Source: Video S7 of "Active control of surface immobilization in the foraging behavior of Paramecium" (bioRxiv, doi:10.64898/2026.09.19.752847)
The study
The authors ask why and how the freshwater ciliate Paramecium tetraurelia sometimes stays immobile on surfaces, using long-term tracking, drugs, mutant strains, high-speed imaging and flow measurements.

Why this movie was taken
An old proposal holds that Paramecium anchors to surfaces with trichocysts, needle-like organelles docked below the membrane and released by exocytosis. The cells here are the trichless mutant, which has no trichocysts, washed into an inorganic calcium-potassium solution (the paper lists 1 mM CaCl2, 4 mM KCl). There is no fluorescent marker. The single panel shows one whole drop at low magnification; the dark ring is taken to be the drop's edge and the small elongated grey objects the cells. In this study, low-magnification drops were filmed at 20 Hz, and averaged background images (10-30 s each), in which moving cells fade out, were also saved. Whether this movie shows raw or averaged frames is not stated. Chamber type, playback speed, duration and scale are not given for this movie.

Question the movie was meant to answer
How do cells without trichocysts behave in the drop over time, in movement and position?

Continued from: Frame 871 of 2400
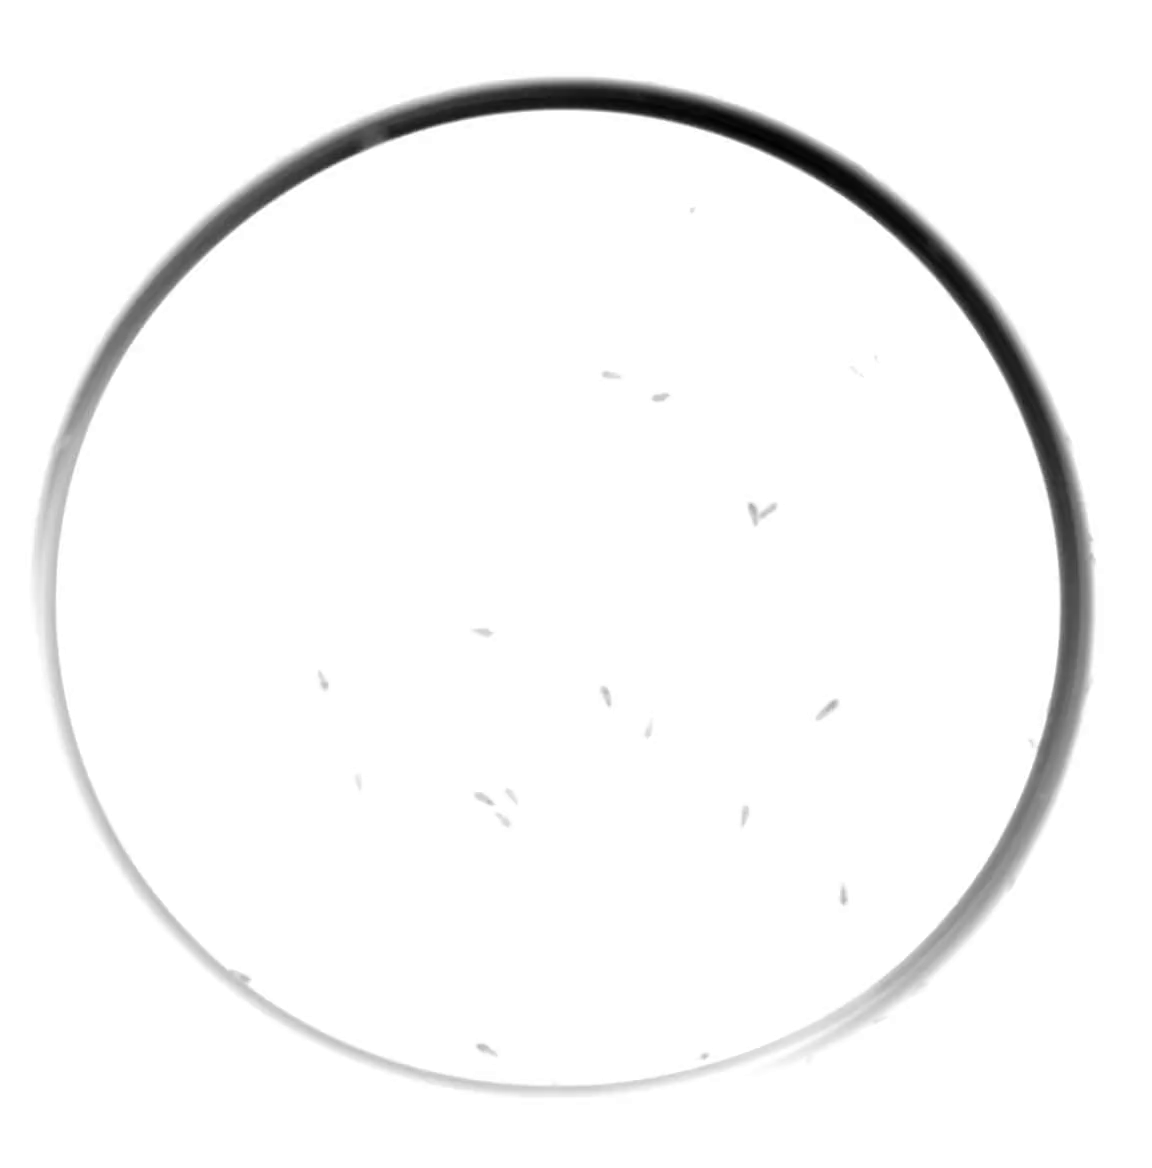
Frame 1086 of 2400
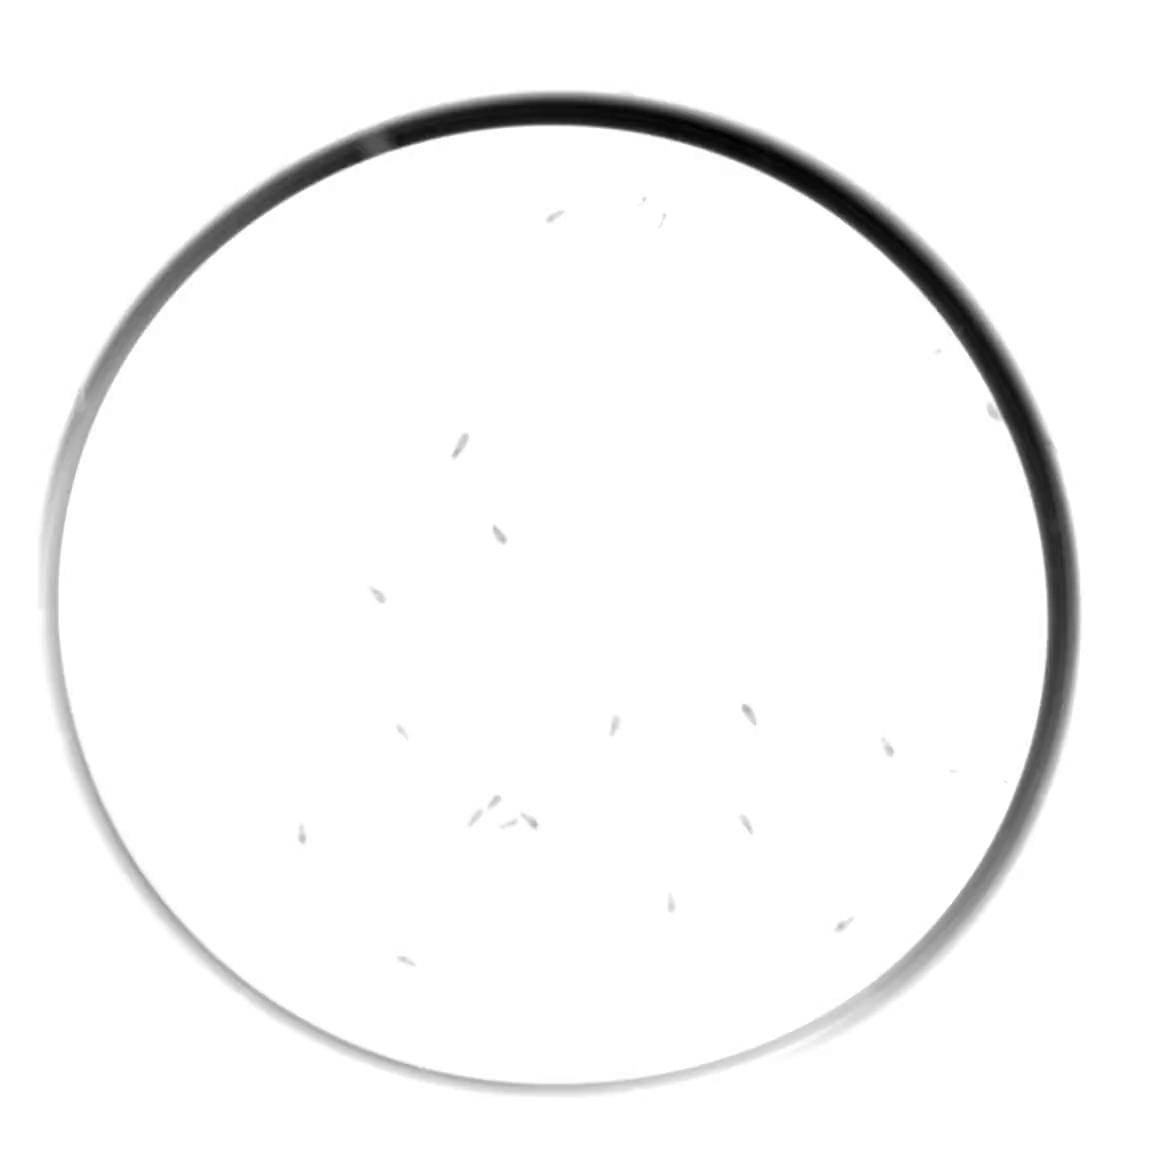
Trichless cells are still exchanging between swimming and rest, with new stops roughly matching departures: about twenty bodies are present throughout, with a brief high in the mid-twenties partway. The hold that kept the V-shaped pair in the upper right has ended, and it ended cell by cell. The pair persists at first, then one partner goes while the other keeps its place; briefly a single body lies about a body length away at a new angle, and soon that too is gone. This is the clearest evidence so far that even a long attachment can be released, and that touching neighbours release separately.

Meanwhile, a cell left of centre arrives and keeps nearly the same place to the end, tilting only moderately once settled, and a spot farther down and left is also held to the end, apparently by one cell that shifts less than a body length. Such stability without trichocysts suggests more than chance slowing. The cluster below and left of centre remains occupied but loosens from a tight knot into four separate bodies, favouring a gathering of distinct cells over one cell averaged several times. The drop keeps shrinking, yet cells near its lower edge leave, so evaporation is not stranding them there.

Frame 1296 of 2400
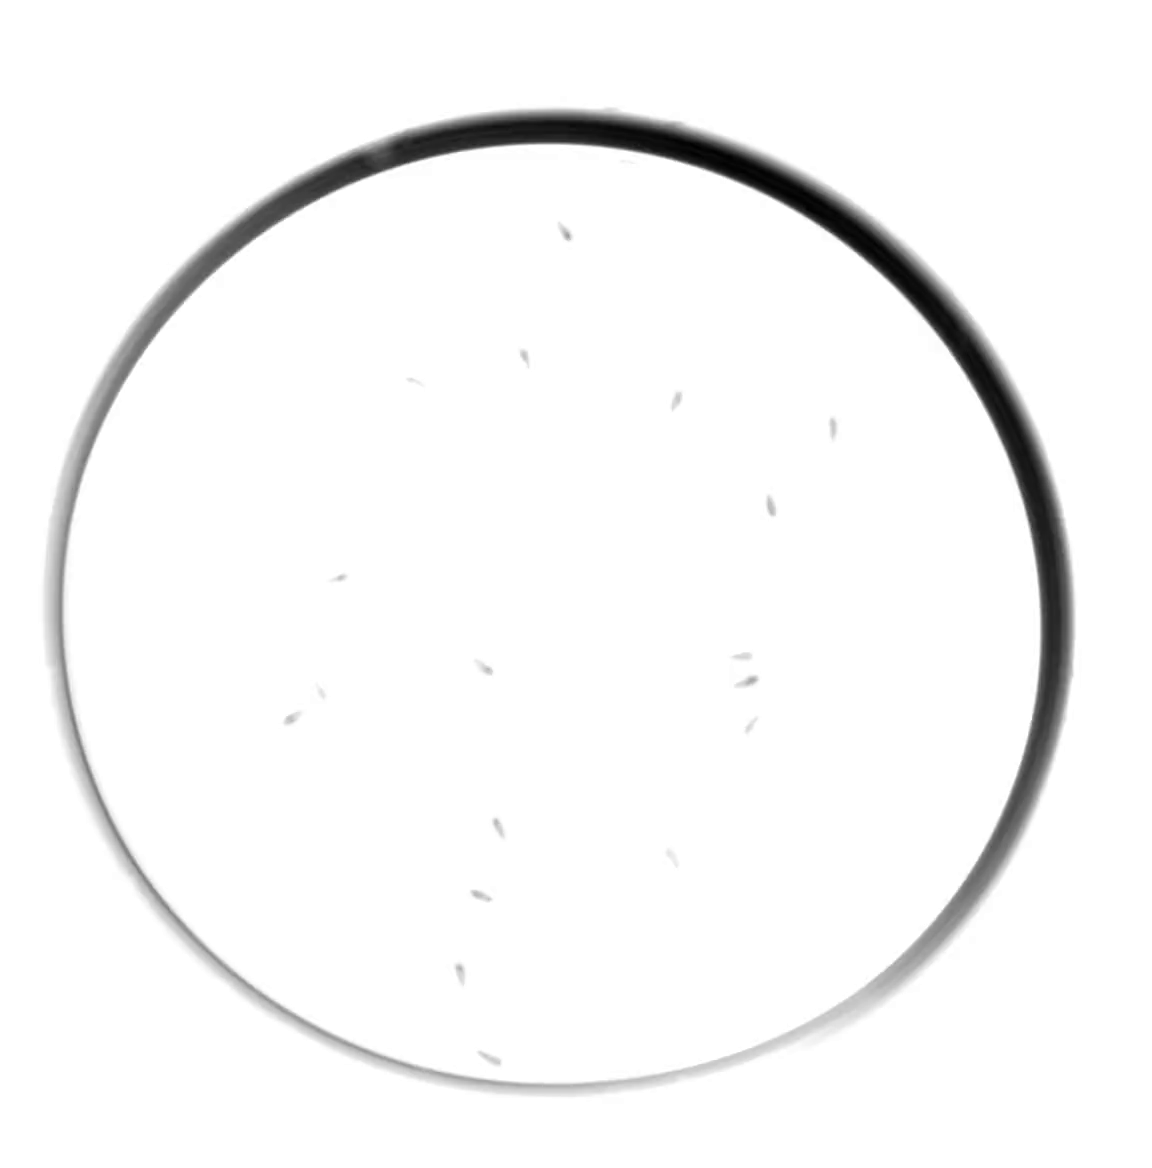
Trichless cells keep turning over rather than piling up: about fifteen to twenty-odd bodies are at rest throughout, yet almost none of those resting at the start is still in place at the end. Their holds last, but end. Two neighbours left of centre and one in the lower right stay within about a body length for more than half the interval while their angles change, consistent with a pivoting hold, then leave. Later, two cells in the upper right take up places they keep, and a loose trio gathers near the spot the lower-right cell had vacated.

The gathering below and left of centre also proves temporary. A second group of several cells forms below it near the meniscus, then disperses, leaving a scattered line of cells. This favours passing attraction, perhaps to respired carbon dioxide, or chance over a fixed sticky patch. The upper edge of the drop recedes, probably by evaporation, but resting cells still favour the interior. The findings fit reversible immobility without trichocysts; they do not show whether cilia grip the surface or hold the cell there by beating.

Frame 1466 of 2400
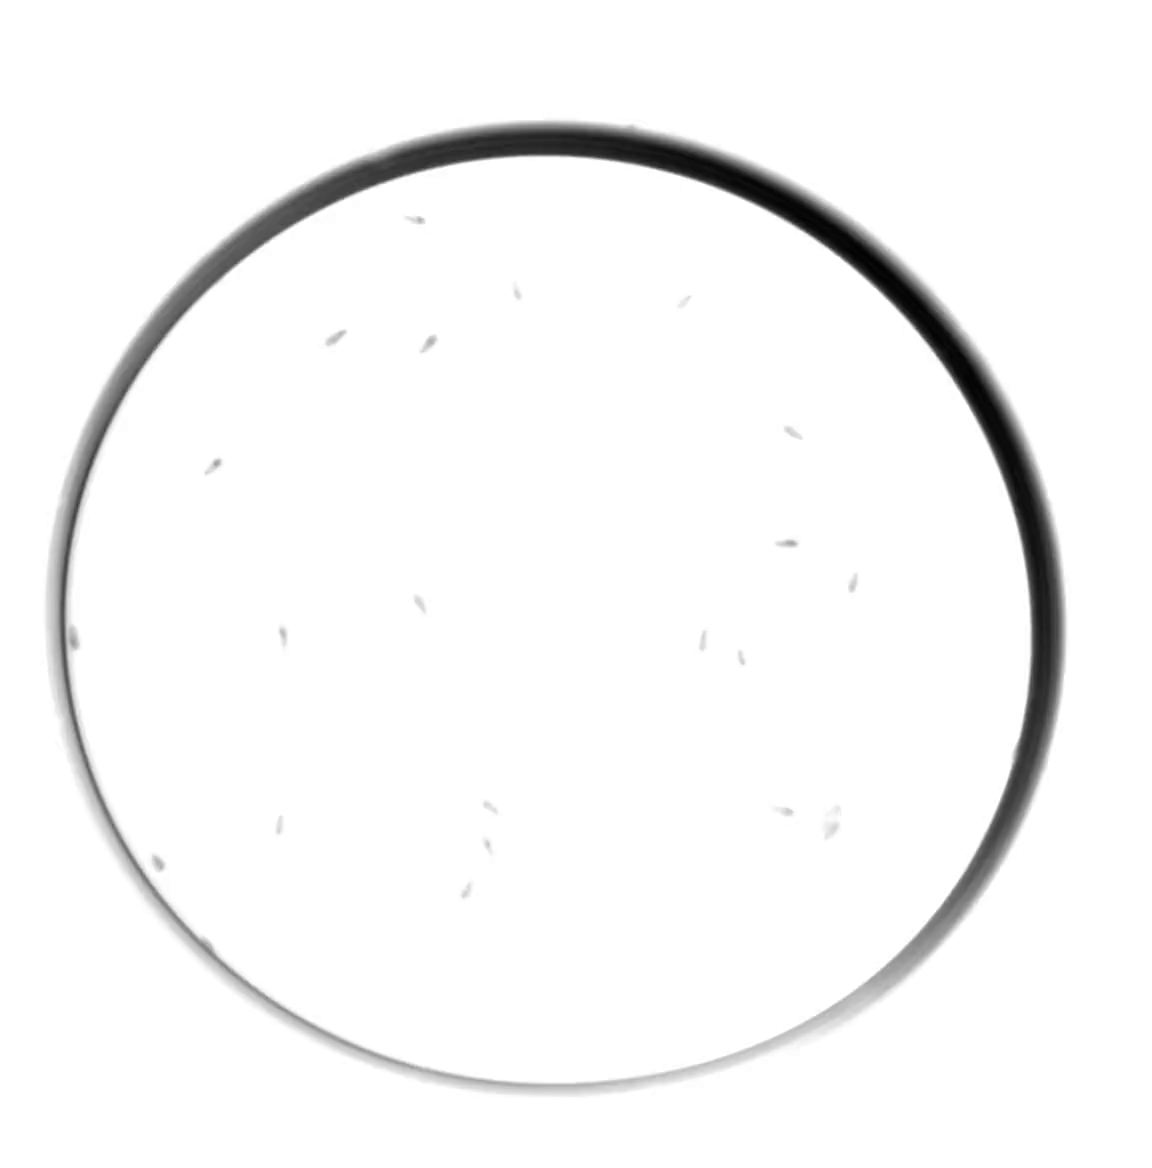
Trichless cells keep exchanging between swimming and rest, now with several overlapping long holds in the upper left. The resting number climbs briefly to the mid-to-upper twenties, drops to about seventeen, and ends just above twenty, so releases still offset new stops. One cell on the upper left arrives early and stays within less than a body length to the end while its axis tilts from upright to slanted. Two cells nearer the top behave similarly for shorter periods. A local hold that permits pivoting explains this better than a rigid tether.

In the upper right, one cell outlasts its partner while turning, amid a short-lived group of four. Its place empties, then is occupied again, by a returning cell or by chance.

A few bodies now lie at or near the left meniscus, and one keeps its place and angle between the last views while standing slightly clear of the contact line. Trapping by the thinning edge may therefore contribute for those that touch it, but resting cells overall are no more common near the edge than its area predicts, and it cannot explain the holds in the interior.

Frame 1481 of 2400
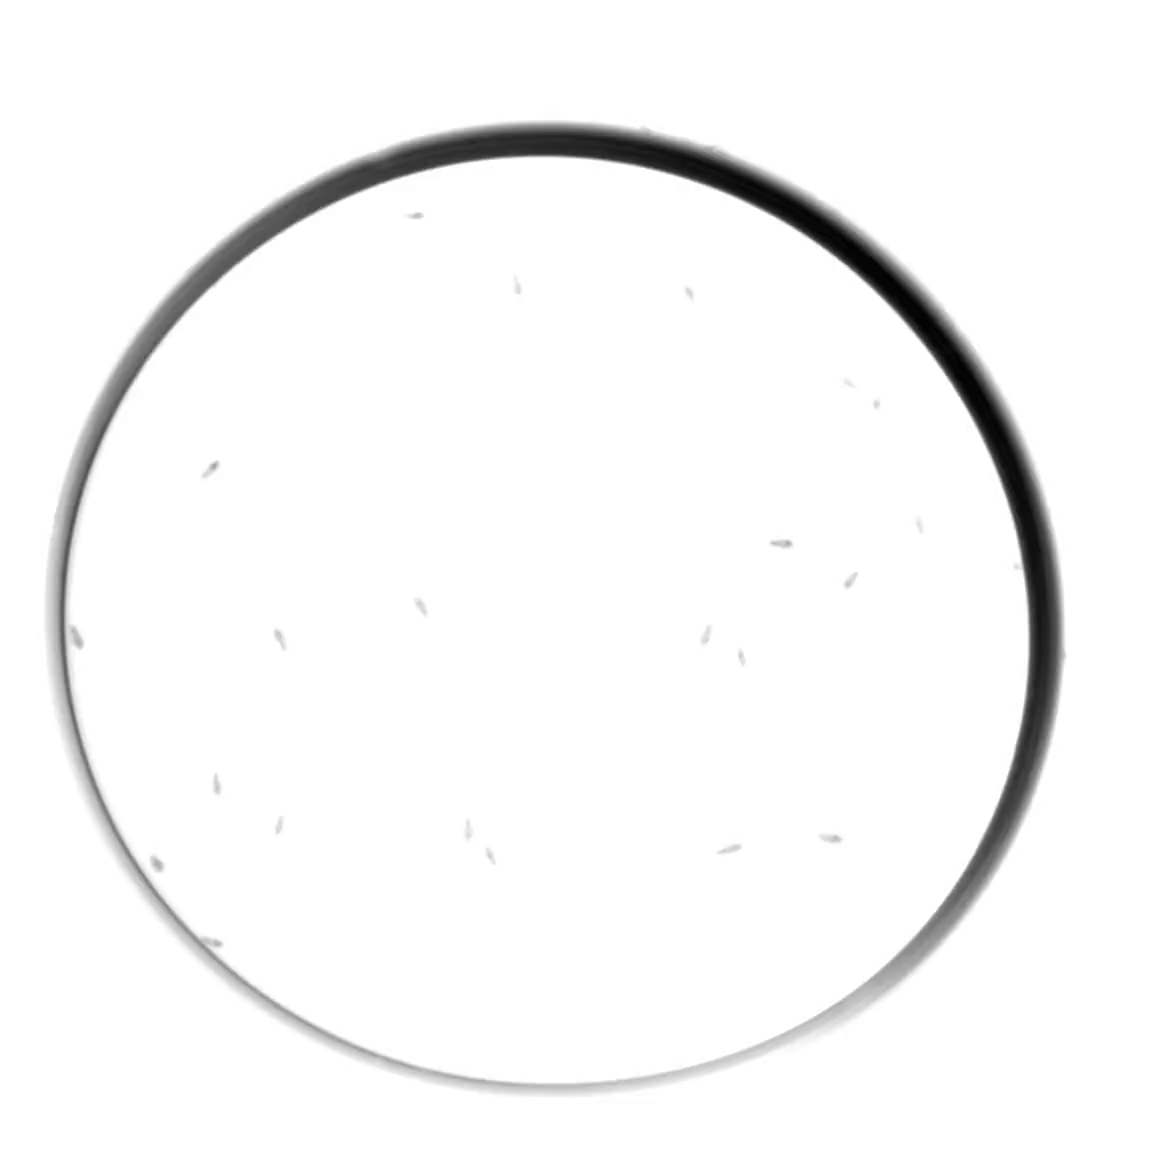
Most trichless cells that were resting keep their holds through this short interval, while a smaller set keeps exchanging, leaving about twenty-two at rest at both ends. Holds end independently: two neighbours in the upper left leave one after the other, yet the cells above and to the left of them stay. In the upper right, one settled cell fades to a trace before vanishing, as expected if averaging catches it for only part of its window.

A cell near the top, right of centre, swings steadily through about 110 degrees while moving less than a body length, the clearest stepwise pivot so far. Other held cells turn too, but not all the same way, so a single shared flow is an unlikely driver. Each cell's own beating cilia more likely turn it about its resting place; whether it grips there at a small contact is not resolved.

Three bodies remain by the left meniscus. The lowest now protrudes clearly from it, while the middle one stands slightly inside the edge, so edge trapping looks possible only for those that touch it.

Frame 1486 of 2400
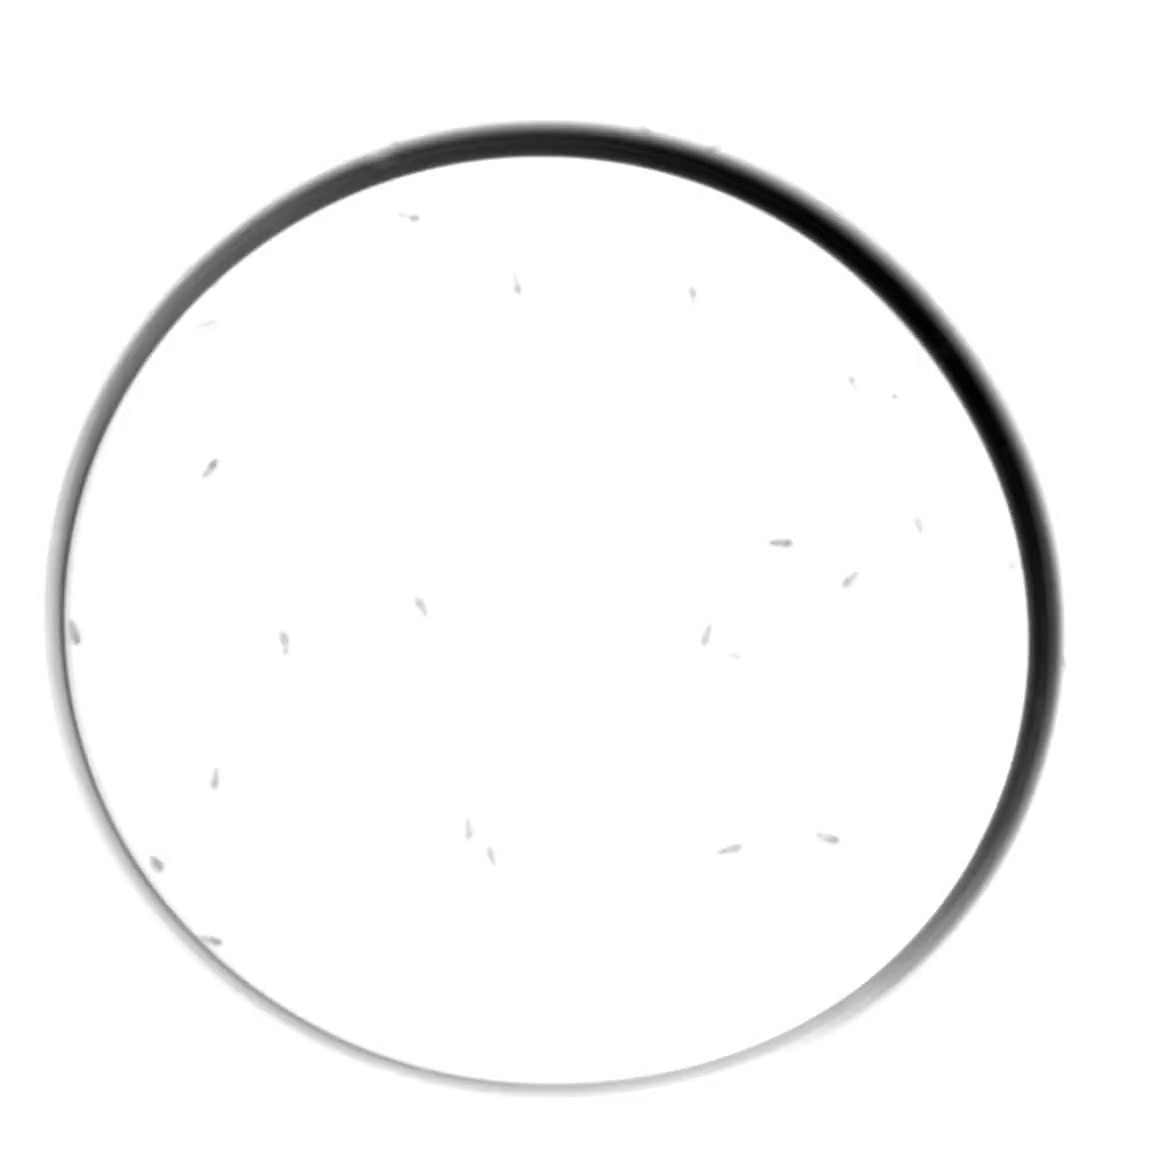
Most resting trichless cells keep their holds through this short interval, with losses slightly outpacing new stops. Around eighteen or nineteen bodies stay within less than a body length, and most of these also keep their angle, including the pair below the centre and the darkest cell on the right. The hold can therefore fix a cell's direction as well as its place for a time, whether because it touches the surface at several points or because its beating cilia push evenly.

Two cells turn instead: the one near the top, right of centre, continues its swing towards upright, and one left of centre rotates without leaving, in keeping with a hold that permits pivoting.

Release stays individual. One lower-left cell disappears while its neighbour above stays, and one of the two cells just right of centre shrinks to a trace beside an unmoved partner. A faint body appears near the upper-left meniscus, probably a brief stop. The left-edge bodies barely change.

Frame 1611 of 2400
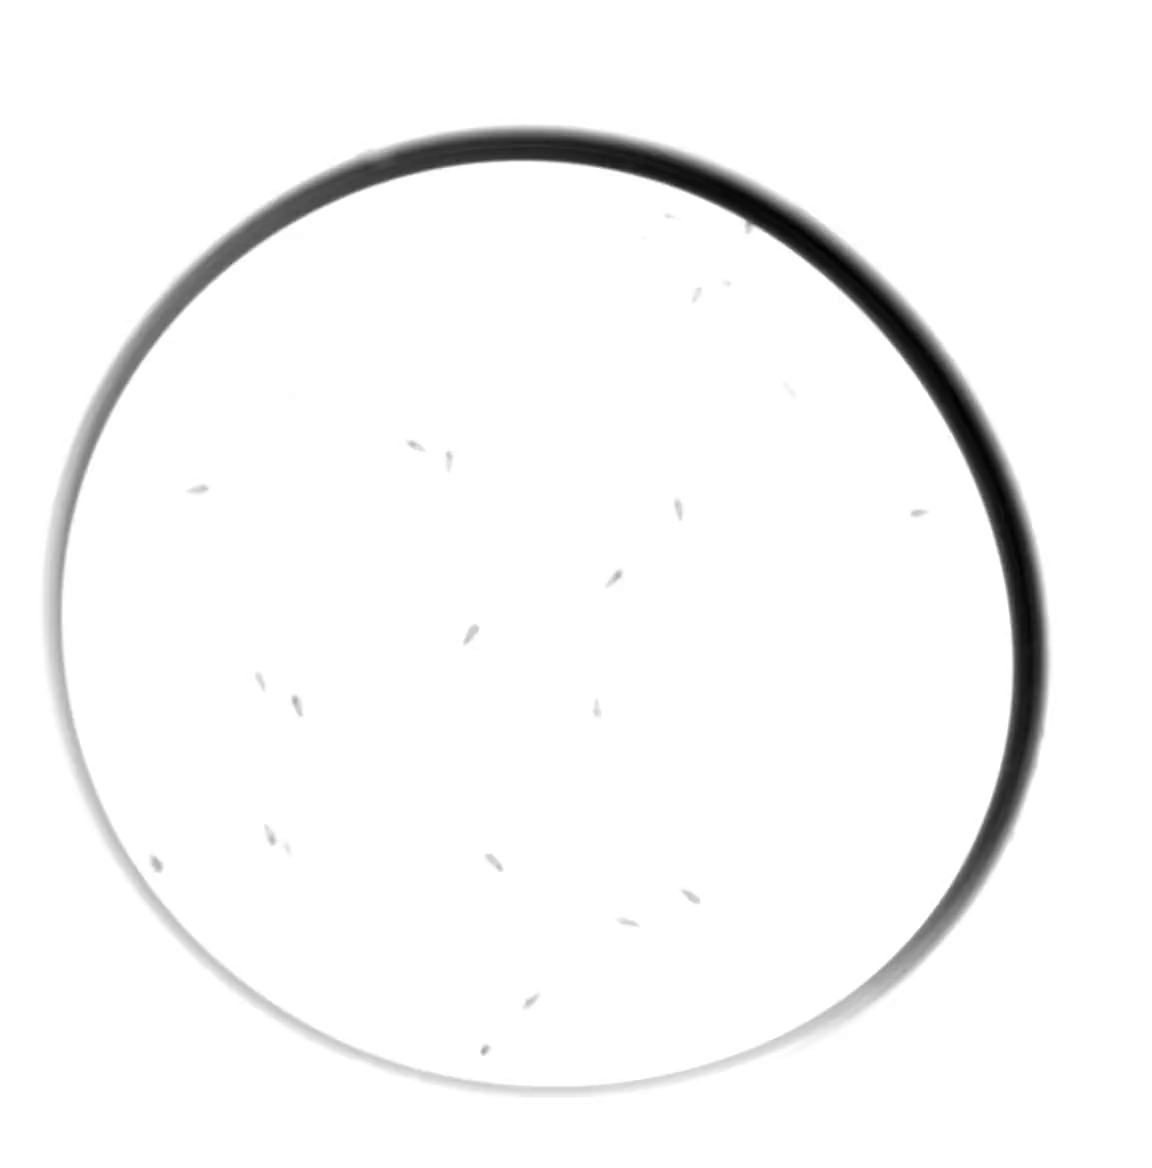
Trichless cells again renew most of the resting population: roughly twenty are at rest at both ends, with a dip to the mid-teens and a later rise to the mid-twenties, yet few of the original cells remain. Most departures come early, so the stability in the last note largely reflected its short interval.

The cell near the top, right of centre, is an exception. It swings from upright to nearly flat, keeps that angle for most of the interval, then appears steep again beside a faint newcomer, all at almost the same point. If it is one cell, its hold allows both pivoting and a stable direction; the movie does not show whether the cell grips the surface or is kept there by its beat.

Right at the start the left meniscus changes abruptly, losing its dark inner line, and the body touching it there soon leaves; the lowest one goes later. This weakens the idea of lasting edge trapping. The third, slightly inside the edge, keeps its place and angle throughout, so it could be a firmly held cell, a dead one or a particle. A group below the centre forms and disperses, again suggesting no permanent sticky patch.

